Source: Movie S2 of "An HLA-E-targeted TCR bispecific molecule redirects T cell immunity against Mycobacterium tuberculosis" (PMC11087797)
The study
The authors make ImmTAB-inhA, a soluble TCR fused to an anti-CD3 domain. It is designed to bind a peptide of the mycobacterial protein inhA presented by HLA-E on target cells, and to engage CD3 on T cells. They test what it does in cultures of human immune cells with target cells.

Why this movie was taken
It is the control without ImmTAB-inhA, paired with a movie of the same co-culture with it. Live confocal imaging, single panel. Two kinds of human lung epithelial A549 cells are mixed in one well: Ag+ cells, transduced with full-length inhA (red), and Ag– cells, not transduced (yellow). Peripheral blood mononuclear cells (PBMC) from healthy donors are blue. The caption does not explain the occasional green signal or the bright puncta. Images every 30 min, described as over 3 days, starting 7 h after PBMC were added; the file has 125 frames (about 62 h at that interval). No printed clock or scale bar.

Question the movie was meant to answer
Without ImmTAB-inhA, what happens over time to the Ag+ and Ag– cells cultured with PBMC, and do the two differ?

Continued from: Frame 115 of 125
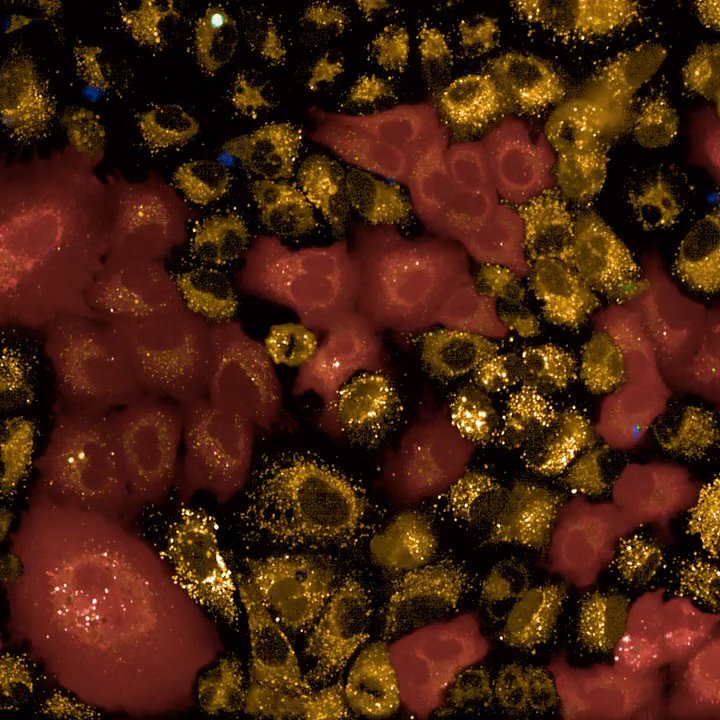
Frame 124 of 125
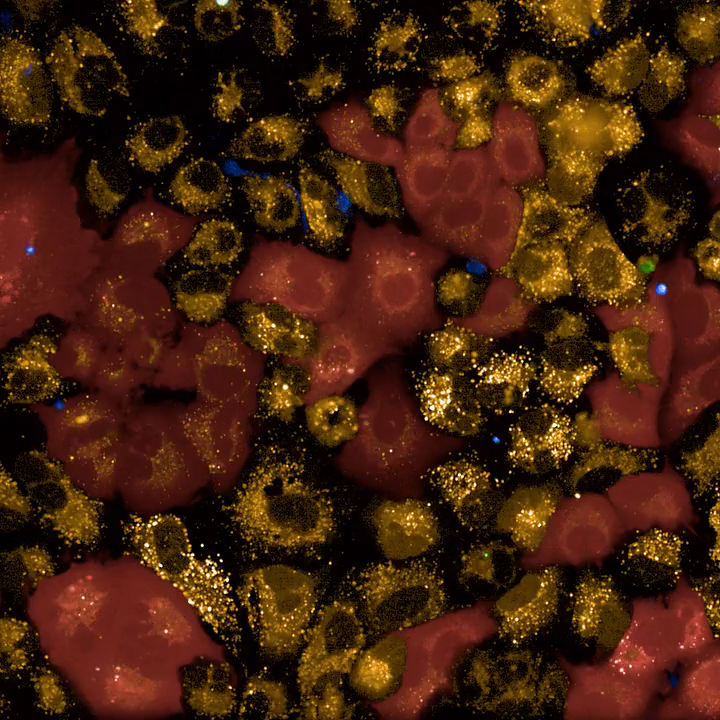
The giant Ag+ cell finally enters mitosis, after more than two and a half days beside PBMC. Its broad margin withdraws abruptly in the first hour, and over about 2.5 h its footprint shrinks to about a fifth, opening a gap that might look like killing. Within the next 30 min furrows separate at least three lobes, and by 4 h it has respread to most of its former area, with three clusters of puncta in nearly one outline. A polyploid cell probably attempted a multipolar division; its daughters may overlap, or cytokinesis may have failed.

Two Ag+ neighbours along the sheet edge also round up, then pass through a ragged stage and flatten within about 2 h, probably after dividing. Cells just above round up about 3 h in and are already respreading through the same ragged stage, so division is likely for them too. The rounded Ag– cell by the arc becomes two within an hour, confirming mitosis, and another has just become ring-like.

One PBMC stretches long processes between intact Ag– cells, suggesting migration. The spindle-shaped body with the unexplained signal becomes compact, its neighbours unharmed. Unaided, these PBMC produce no visible antigen-selective loss; both populations have expanded.

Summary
A549 cells kept dividing, crawling and spreading beside PBMC that mostly scanned them without lasting engagement. At 7 h, about a dozen Ag+ and a dozen Ag– cells shared open substrate with many round lymphocytes. Divisions of both types recur from the first hours to the end: cells withdrew their margins, rounded and usually became two daughters within 30–60 min, which then respread. Rounding was probably driven by cortical actomyosin tension, and several collapses that resembled injury proved mitotic.

By 39 h, Ag– cells were numerous and apparently separate, while Ag+ cells formed cohesive groups. By the end, Ag+ patches, probably joined by adherens junctions, and crowded Ag– cells filled most of the field. Ag+ area rose from 18% to about 40% of the field; by eye, Ag+ cells approach forty and Ag– cells about eighty. PBMC became sparse. The unexplained signal often marked compact, PBMC-sized bodies, probably dying PBMC, whose neighbours survived. Without the bispecific to link HLA-E–peptide to CD3, T cells apparently lacked a strong enough trigger to kill, and alloreactive or NK killing was not evident. HLA-E carrying leader peptides normally restrains NK cells through NKG2A (PMC9306587), which might contribute.

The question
Without ImmTAB-inhA, both Ag+ and Ag– cells survive and expand, and PBMC do not visibly eliminate either. The movie answers this clearly for gross killing: compare frames 1, 32, 65, 88 and 124, with frames 40–41 showing an apparent collapse resolving into division. The paired movie shows what killing looks like here: PBMC pile onto Ag+ cells for hours, a large Ag+ cell collapses within 30 min, never respreads and fades, while Ag– cells remain. Ag+ area there peaks near 9% of the field and ends near 3%. No such sequence occurs in the control. Whether the two populations differ is answered only partly. Ag– cells end more numerous, but unequal division, migration or slight Ag+ loss could contribute. A few fates stayed open, including an Ag– cell that collapsed and left view at frames 104–106, so rare deaths remain possible. Each condition is one field, and there is no PBMC-free control.

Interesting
1. Giant Ag+ cells divide into three or more parts (frames 83–88 and 115–124), suggesting polyploidy and multipolar mitosis, which are linked in other cancer lines (PMC6721694). I am fairly confident of the multi-lobed division, less so of its cause. Label DNA, centrosomes and tubulin, and follow the daughters' ploidy.

2. Ag+ cells form sheets, whereas Ag– cells look separate. Much of this difference is probably visibility: the diffuse Ag– label fades, leaving puncta inside dark rims at background level that neighbours do not enter, as around the star-like cells of frame 124. Dilution by division or bleaching could explain the fading; the Ag+ signal also dims by more than a third. Confidence in a true adhesion difference is low. Stain E-cadherin and a membrane marker, and include an empty-vector line.

3. PBMC fall from about 72 at the start, and 90 or more within 4 h, to about 40 by 19 h and fewer than ten at the end. With the bispecific, about 100 drop to 30–38 and then hold, although the label dims similarly. CD3 engagement may therefore keep T cells alive or in place; unstimulated cells may die, leave or be engulfed. I am confident of the decline, not its cause. The unexplained signal is not a general death marker: it is essentially absent from the collapsing Ag+ cell in the paired movie. Add IL-7 or IL-15, use a viability dye, and track marked PBMC and phagocytes.

